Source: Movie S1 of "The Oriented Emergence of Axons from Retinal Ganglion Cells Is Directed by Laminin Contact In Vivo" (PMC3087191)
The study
The authors use time-lapse imaging of zebrafish retinal ganglion cells (RGCs), in culture and in living embryos, to ask how the site where the axon emerges is chosen, and whether intrinsic or extrinsic factors matter.

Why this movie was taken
It is the culture part of the description of a marker, Kif5c560-YFP, the constitutively active motor domain of rat Kinesin 1 fused to YFP, reported earlier as an axonal microtubule marker in cultured hippocampal neurons. ath5:GAP-RFP transgenic embryos were injected with Kif5c560-YFP mRNA at the one-cell stage; eyes were dissociated at about 30 h post-fertilization and imaging began 1–2 h after plating. Magenta: membrane-targeted RFP, labelling RGCs. Green: Kif5c560-YFP; overlap looks white. Two panels, A and B, show separate RGC cultures, each with its own clock (hr:min:s:ms) running from 0 to about 13 h. No scale bar is visible.

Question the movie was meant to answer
Where is the Kif5c560-YFP signal in isolated RGCs over time, and how does its location relate to the cell's processes and their growth?

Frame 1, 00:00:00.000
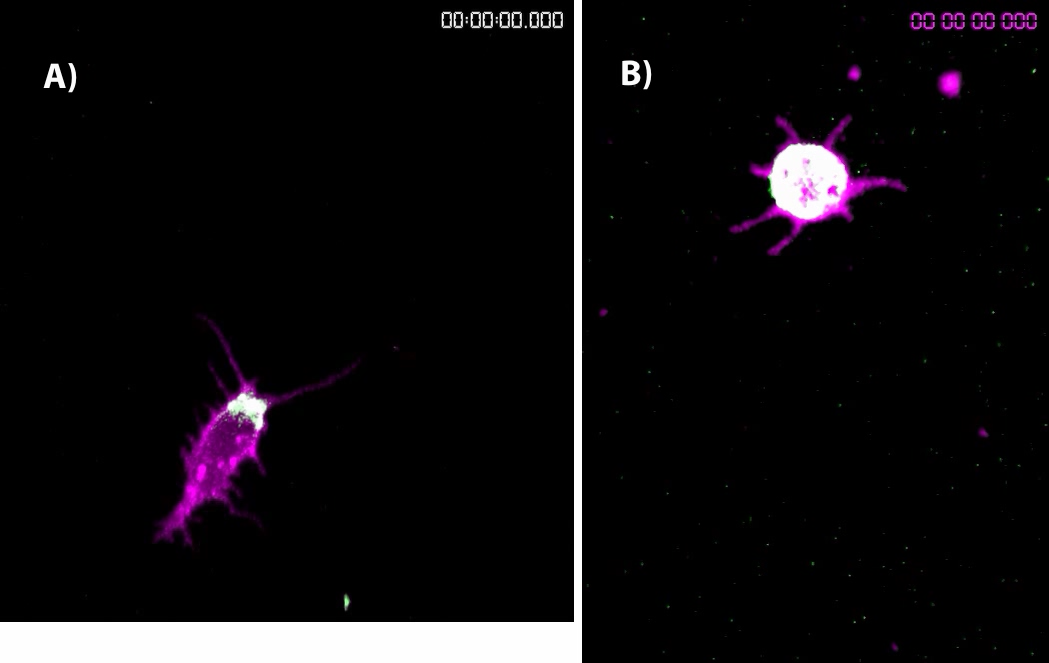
These retinal ganglion cells (RGCs) were pulled from the eye around the time they would be making axons, so each must now break symmetry without retinal neighbours or the basal lamina that lies where the axon normally emerges in vivo [PMC1636330]. Kif5c560-YFP is a Kinesin-1 motor domain without its cargo-binding tail. It walks constantly toward microtubule plus ends and marks the future axon in hippocampal neurons, although studies disagree on whether it prefers stable or newly polymerized microtubules [PMC4805541]. Where it collects should therefore report where the cell's microtubules favour plus-end transport, and the movie can test whether that bias precedes, follows or switches between growing processes.

The two cells start in different states. The RGC in A is already polarized: Kif5c560-YFP is packed into one pole of its elongated body, at the base of several thin processes, while the opposite, tapering end and its short filopodia carry almost none. This asymmetry could be inherited from the retina or have formed in the hour or two since plating. The RGC in B is round, with short neurites all around it; the motor fills its soma, though saturation may hide any internal bias, and its neurites show membrane RFP with little motor. No process in either cell can yet be called an axon.

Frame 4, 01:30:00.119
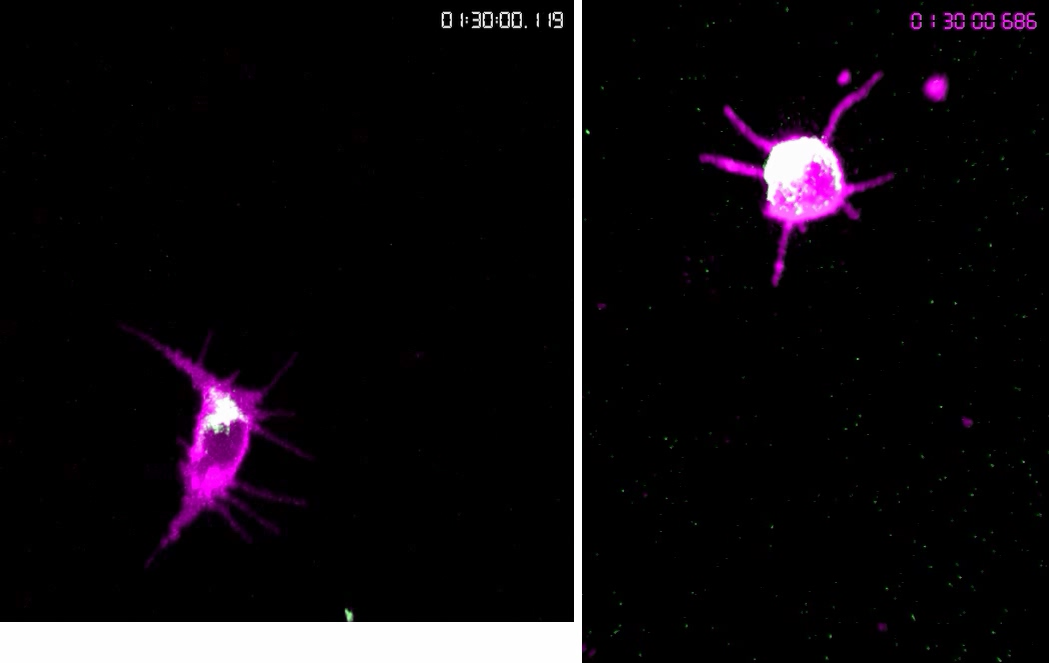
The RGC in B develops an asymmetry inside its soma before any neurite stands out as an axon, though one sample cannot show that it will last. Kif5c560-YFP filled almost the whole body at first and was still strong near its lower edge at half an hour. By one hour it had withdrawn from that edge, and it now concentrates on the upper left. The motor has probably followed a reorganized microtubule array, although a shifting nucleus that excludes it, or cell flattening, could contribute.

Outgrowth does not require this accumulation. After most of its first neurites shortened, B extended longer ones on several sides, including one from the motor-poor edge, and none has visibly filled with motor.

The RGC in A keeps its motor at the same pole while the thin processes there shrink and are replaced, one now thickening at its base. The microtubule bias therefore outlasts individual, probably actin-driven, protrusions. New filopodia at the motor-poor end show that protrusion is not confined to the marked pole.

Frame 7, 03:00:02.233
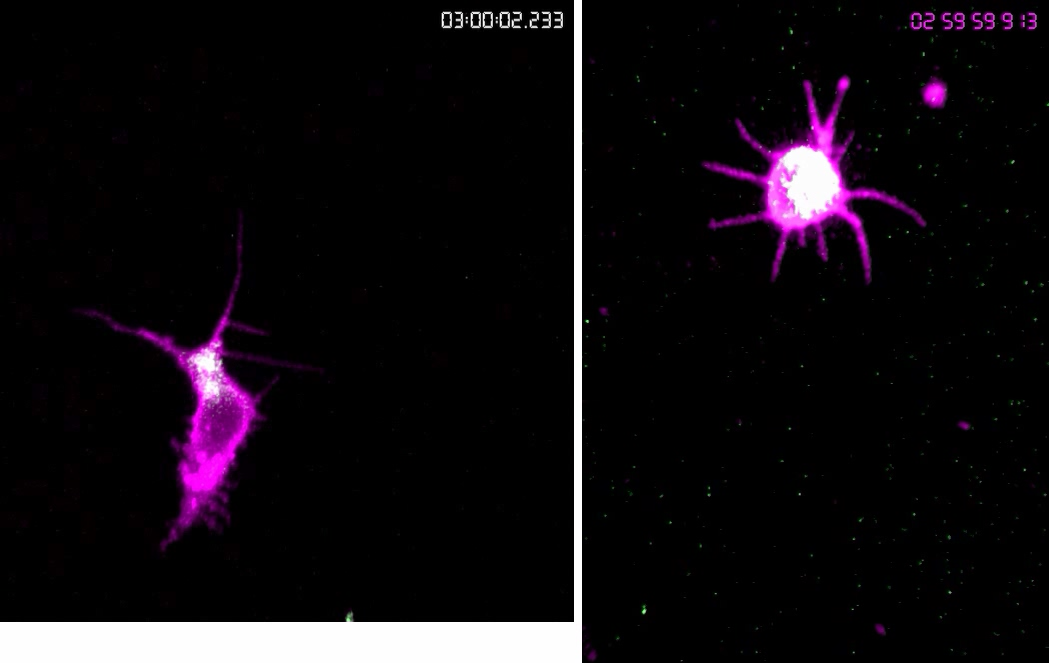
The RGC in A is turning its motor-rich pole into an outgrowing region. Through 02:30 the pole kept its Kif5c560-YFP while thin processes came and went. In the last half hour it drew out into a narrow neck carrying two long processes, and the motor advanced into the neck. The opposite end meanwhile lost its longer filopodia and kept only short ones. In this cell, then, the motor marked the pole before the larger extension formed there. Microtubules probably push into the neck together with the motor, but the thin branches beyond it still carry little, so neither is clearly an axon.

The RGC in B has not settled on a side: its motor moved from the upper left to the right, then up, then back toward the centre and right, within half-hour steps. A shifting microtubule array, or a nucleus or soma that rotates, could explain this wandering. Its neurites keep extending and retracting all around without filling with motor.

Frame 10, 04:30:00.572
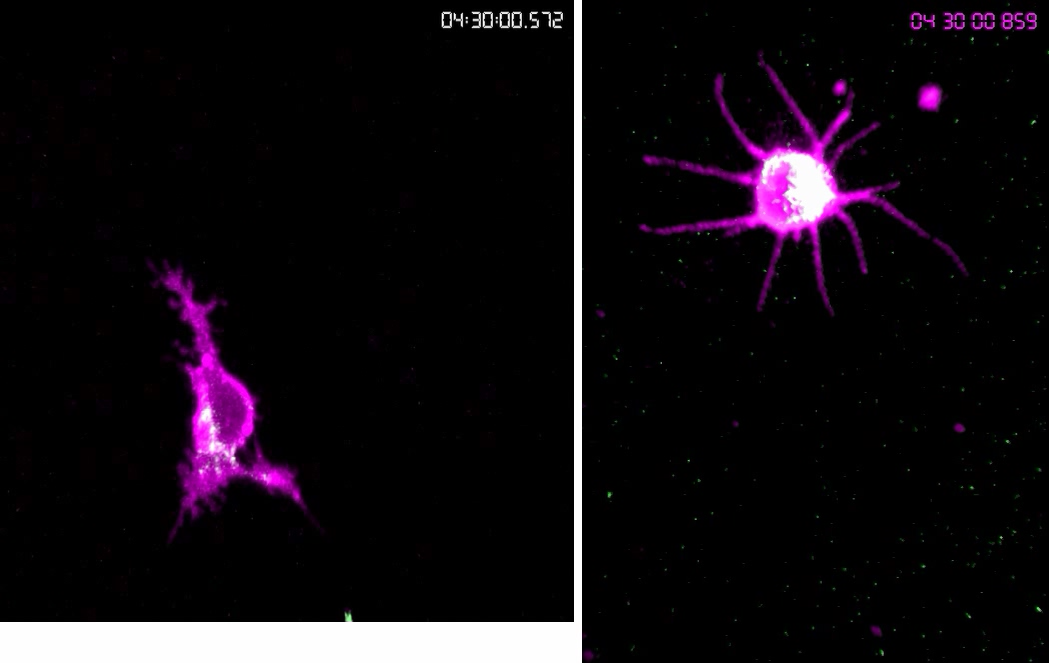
The RGC in A is reversing its polarity. By 03:30 some Kif5c560-YFP had followed the lengthening neck almost to its branched tip, as expected of a future axon, with most at the neck's base. By 04:00 it had left that process and lay on both sides of the motor-poor oval that is probably the nucleus. By 04:30 it had cleared the neck side and lay along one flank of the nucleus and just beyond it, with about a third in the formerly motor-poor pole. The cell body kept its orientation, so the motor itself relocated, probably as the preferred microtubules were lost or destabilized on one side and favoured on the other. The earlier bias was thus strong but reversible.

The motor had passed the nucleus before a thick side process appeared on that side, now with a little signal in it. The abandoned process persists but has lost its long filopodia and stopped advancing.

The RGC in B lengthens many neurites, all still motor-poor, while its motor shifts within the soma, now to the right.

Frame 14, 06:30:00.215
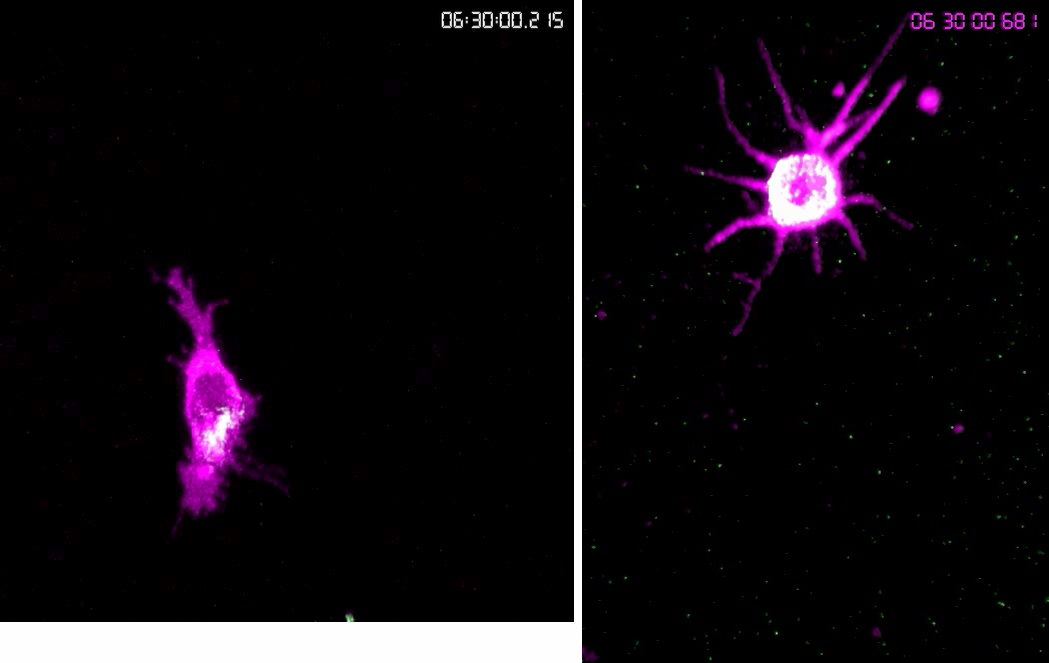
The RGC in A is moving its motor back and forth between its two ends, so the polarity reversal at 04:30 was one swing among several. By 05:00 most of its Kif5c560-YFP, including all the dense signal, had jumped to the far end of the upper process, leaving a faint remainder along the flank of the nucleus. By 05:30 nearly all of it was in the lower pole, and it stayed below or beside the nucleus through 06:30. The favoured end is the livelier one: with the motor inside, the upper process spread longer filopodia and a side branch, while the lower side process thinned. Once the motor left, that branch was lost and the tip drew back slightly. Motors probably detach, diffuse through the soma and rebind wherever microtubules are currently favoured; half-hour sampling could miss further swings. In hippocampal neurons the same motor domain also moves in and out of different neurites before settling in the future axon [PMC4805541].

The RGC in B also cycles its motor, but within the soma: right, below, top, below, then a ring around a weaker centre, possibly the nucleus. Its neurites still carry little motor. Two upper-right neurites lengthen and thicken after the motor's visit to the top, while several others shorten, which hints at competition but not yet an axon.

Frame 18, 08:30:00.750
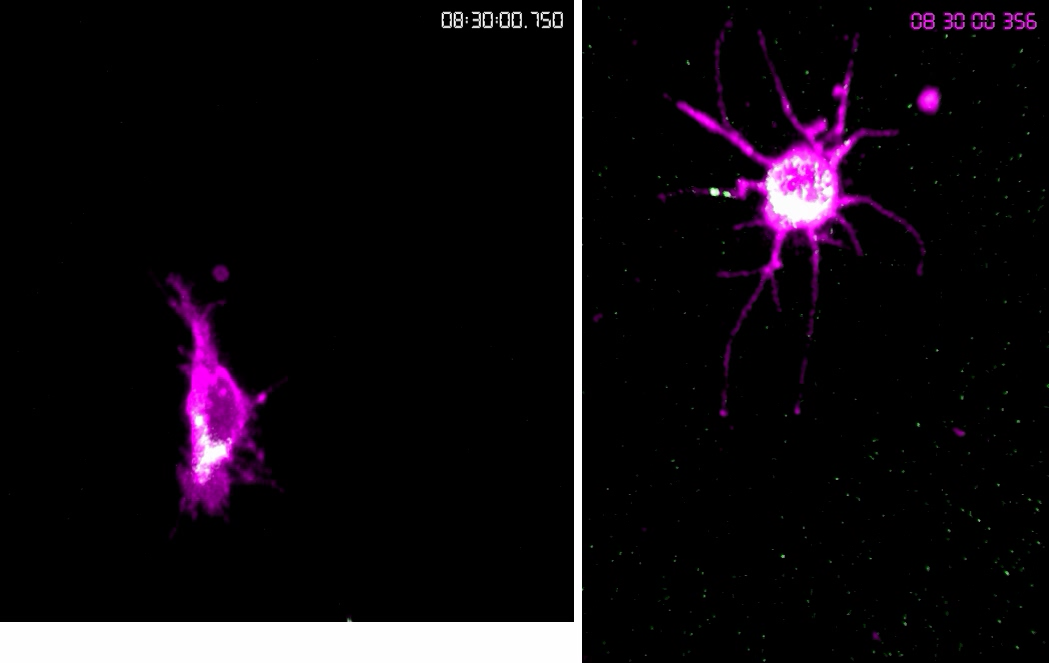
The RGC in B now sends Kif5c560-YFP into a neurite, but only briefly. By 07:30 the motor had shifted to the right half of the soma and accumulated at the far end of an upper-right neurite, which was thin at 07:00 and thick while it held the motor. This fits plus-end-directed transport along microtubules pointing outward. The neurite had already touched a stationary membrane-labelled particle at 07:00, so contact might have favoured the entry. By 08:00 the motor had left and the neurite was much shorter, so this was a transient bout rather than axon commitment. At 08:30 the motor lies mainly in the lower soma, and two spots occupy a left neurite, probably a second, weaker entry.

Growth does not require visible motor: the lower-left neurite lengthened by 07:30 while the soma's motor lay on the right, and another lower neurite is now just as long without filling.

The RGC in A swings again: motor low at 07:00, along the upper soma and flank of the nucleus at 07:30, then low from 08:00. A bright patch capped a thin upper process at 07:30, though a detached speck nearby at 07:00 makes debris possible. The lower protrusions lengthened with motor nearby and shortened once it left, and neither end has gained lasting length.

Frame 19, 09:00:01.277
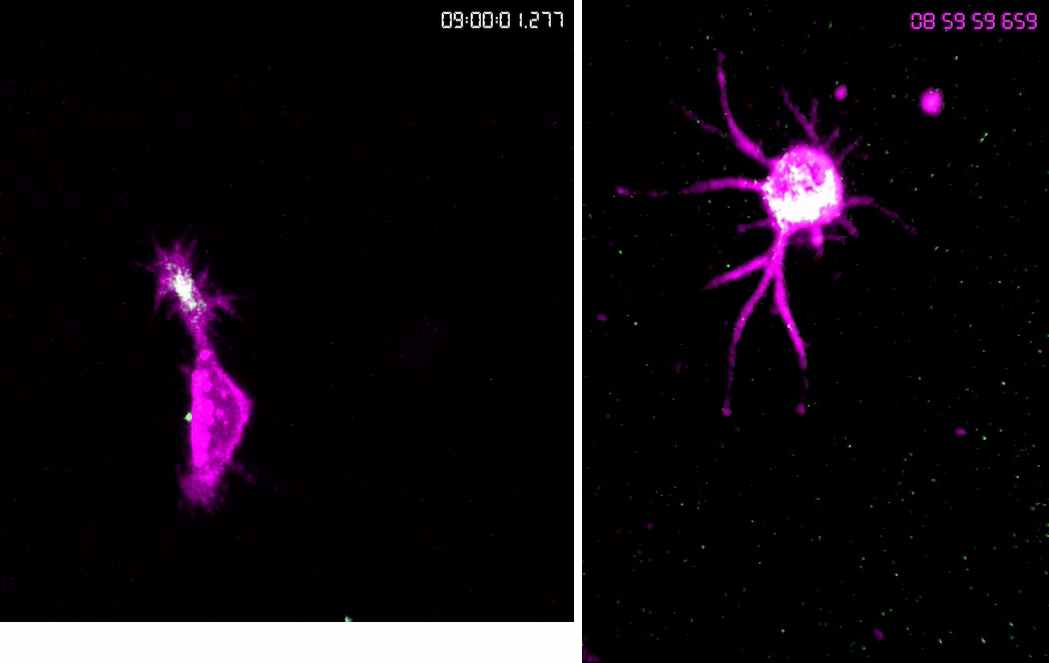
The RGC in A swings its polarity again. Within half an hour nearly all the Kif5c560-YFP has left the pole below the nucleus and gathered at the far end of the upper process, leaving the soma almost empty. That end now spreads a fan of filopodia and reaches farther, while the lower protrusions have shrunk. This again links motor arrival to local protrusion, though the sampling cannot show which came first. Probably the preferred microtubules now point into this process, but earlier visits were reversed.

In B the motor stays in the lower soma and growth shifts toward that side. The upper-right and right-hand neurites shorten, while the two long lower neurites thicken and now share a trunk, perhaps by zippering together. Their tips have hardly moved, so they gain calibre, not length. The left neurite, which carried two motor spots, has lengthened and thickened without them; a brief motor entry may have preceded its growth, although the spots could have been debris.

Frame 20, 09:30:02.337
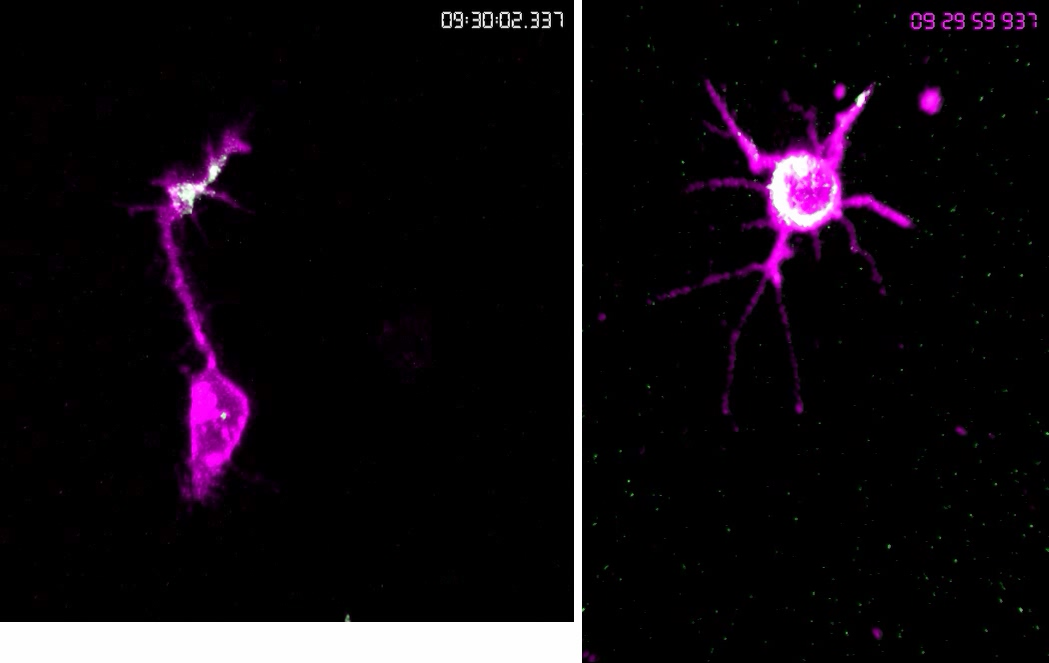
The RGC in A turns its latest polarity swing into rapid outgrowth. Kif5c560-YFP had already filled the end of the upper process at 09:00, and within half an hour that process has more than doubled in length. The motor travelled with the tip: it packs the growth cone and one leading branch, while the shaft, the soma (apart from one speck) and the thinner side branches hold little. Outward-pointing microtubules probably deliver motors to the end faster than they can return, and the branch they enter becomes the main advance. The lower pole gains nothing. This is the most axon-like behaviour so far, though not proof of commitment.

In B the motor leaves the lower soma for a ring, strongest on the left and weakest on the upper right, around a probable nucleus, and fills the tip of the upper-right neurite, which has regrown. Its entry into that neurite thus does not follow the densest side of the ring. A right-hand neurite also thickens without motor. The thickening noted in the lower and left neurites has reversed, so it was transient.

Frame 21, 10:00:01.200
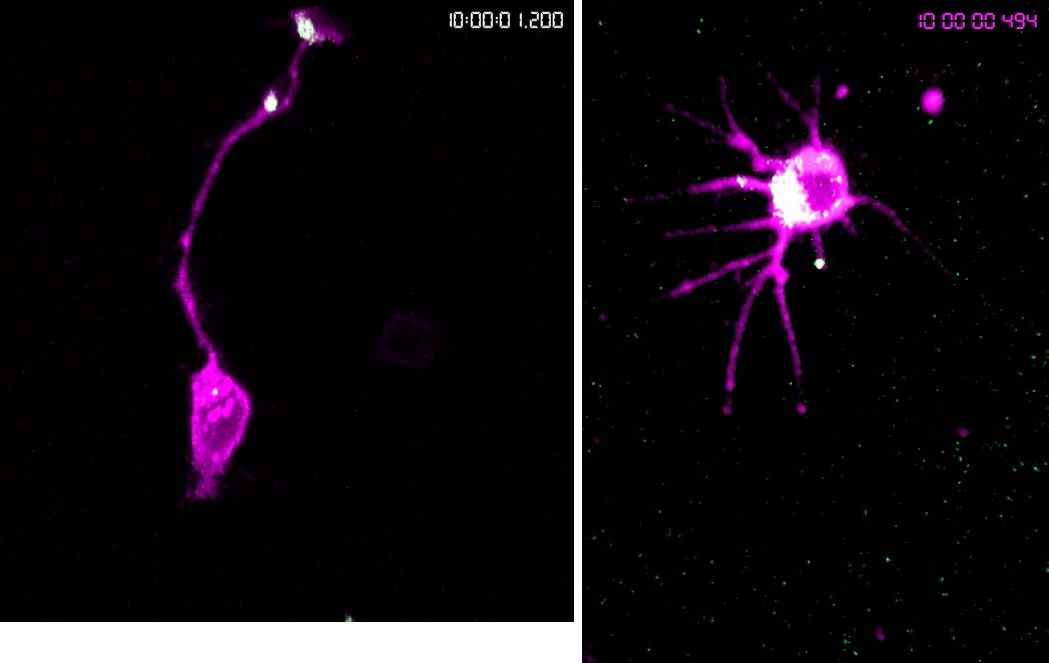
The RGC in A is now building what looks like an axon. Its upper process has lengthened again by about half, bringing the growth cone to the edge of the imaged field, and Kif5c560-YFP has moved on with the growth cone. The former fan of filopodia has been resolved into a slender, mostly unbranched shaft, as if the motor-filled branch became the trunk while its competitors were withdrawn. A second motor patch sits on a short stub where the shaft bends, probably a losing branch or former growth-cone site. The shaft and soma remain nearly empty and the lower pole gains nothing, consistent with stable, outward-pointing microtubules that retain motors near the tip. This visit has lasted through an hour of advance.

The RGC in B reverses again. Its motor packs the left side of the soma, and the upper-right neurite it had filled has collapsed. Several left-hand neurites lengthen or thicken, one holding a small motor spot. A bright spot also caps a short lower neurite, although debris is possible. Motor entry in B therefore still does not secure growth.

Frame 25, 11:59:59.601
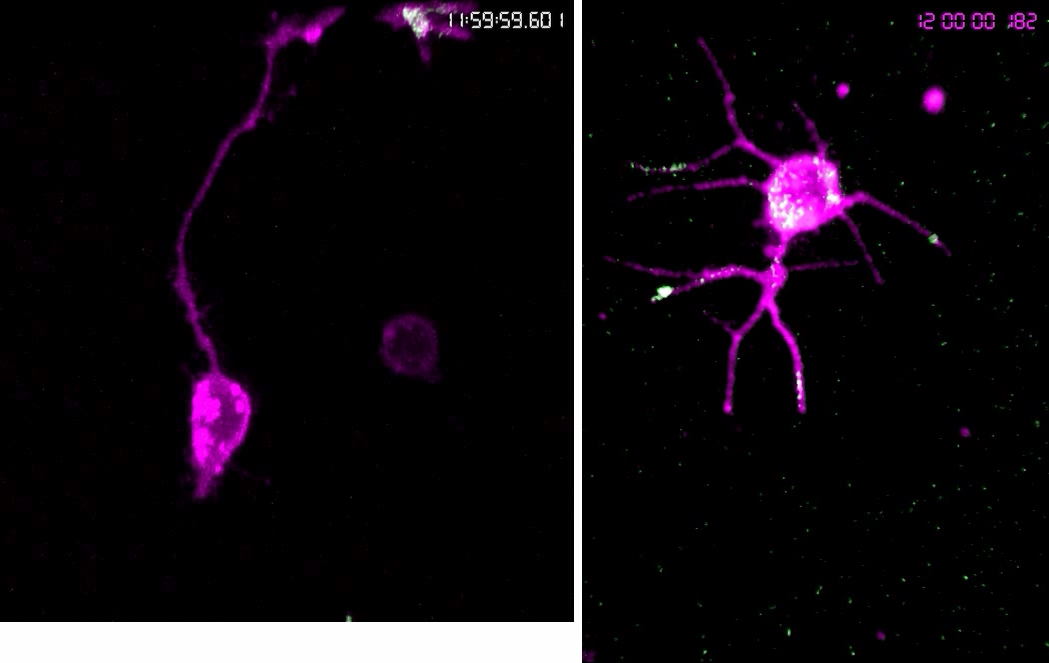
The RGC in A keeps its axon-like polarity: Kif5c560-YFP has stayed with the upper process for about three hours, while the soma and lower pole remain almost empty. At 10:30 no motor was visible anywhere in the cell, so the tip had probably grown out of view. A motor-packed growth cone was back by 11:00 on a slightly shortened process, and by 12:00 it had turned and advanced far to the side, with part of its shaft apparently outside the field. A brief pullback therefore did not send the motor back to the soma, unlike the earlier swings. The second, stub-borne patch disappeared by 10:30. A round neighbour is becoming visible beside A as its membrane RFP brightens, perhaps a later RGC switching on the ath5 reporter, so A is not strictly alone.

The RGC in B is now exporting motor from its soma into several neurites, and the set changes every half hour. A patch sat in an upper-left neurite at 10:30 and was gone at 11:00, when motor lay in the upper-right and lower neurites, with small spots in a lower-left and a right-hand neurite. At 11:30 the upper-left side and the lower neurite held most, and the soma had dimmed by about half. By 12:00 the main patch had moved to a lower-left branch, a spot sat in a right-hand neurite, and the soma had partly refilled. The filled upper-right neurite has collapsed again. Outward microtubule tracks probably form in many neurites, but none yet retains the motor as A's process does.

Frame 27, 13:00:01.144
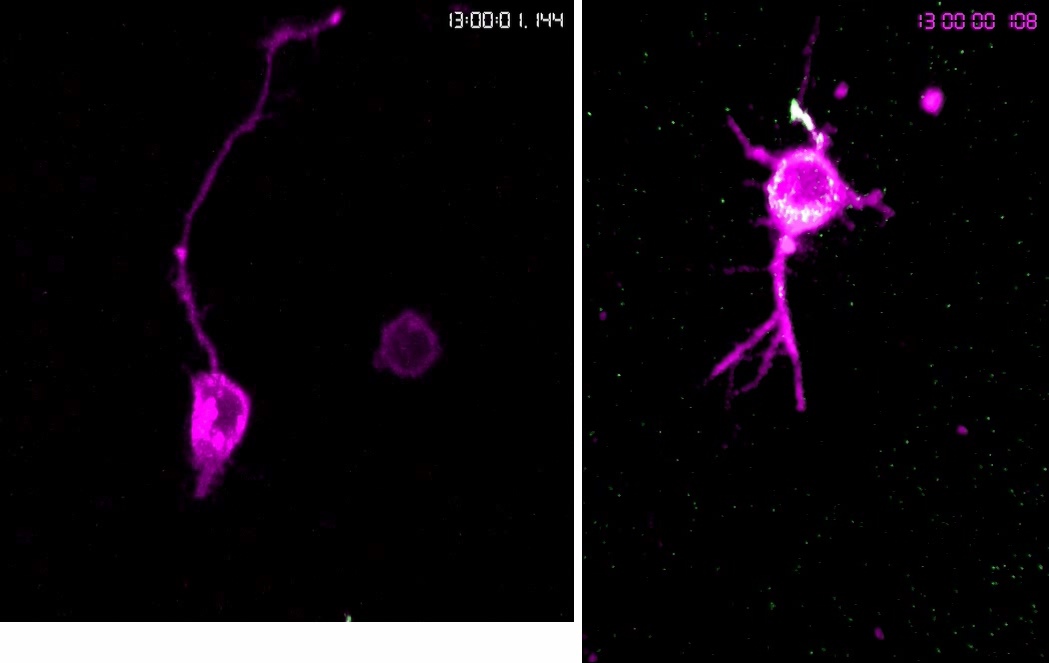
The RGC in B is still switching its favoured neurite. By 12:30 the scattered motor patches had given way to one dominant pool of Kif5c560-YFP along a lower-left branch, while the soma dimmed. By 13:00 that branch had emptied, the motor had returned to a ring around the probable nucleus, and a second pool packed a short upper neurite on the opposite side. Filling brought the lower branch no obvious length, and several left and right neurites shortened. Winning the motor briefly is therefore not commitment; the filled upper neurite bears a thin extension beyond the motor, but its fate is unknown.

The RGC in A keeps its long process, with soma and lower pole still motor-free. No motor is visible at 12:30 or 13:00, so the growth cone has probably advanced out of view, although signal loss is possible. A side arm that the distal shaft put out at 12:30 is gone by 13:00. Over these 13 hours, A's motor wanders before polarization and then enters the winning process before its sustained outgrowth, suggesting that RGCs can polarize in culture without the layered retina and with no fixed early site; contacts with the dish or with neighbours are not excluded.

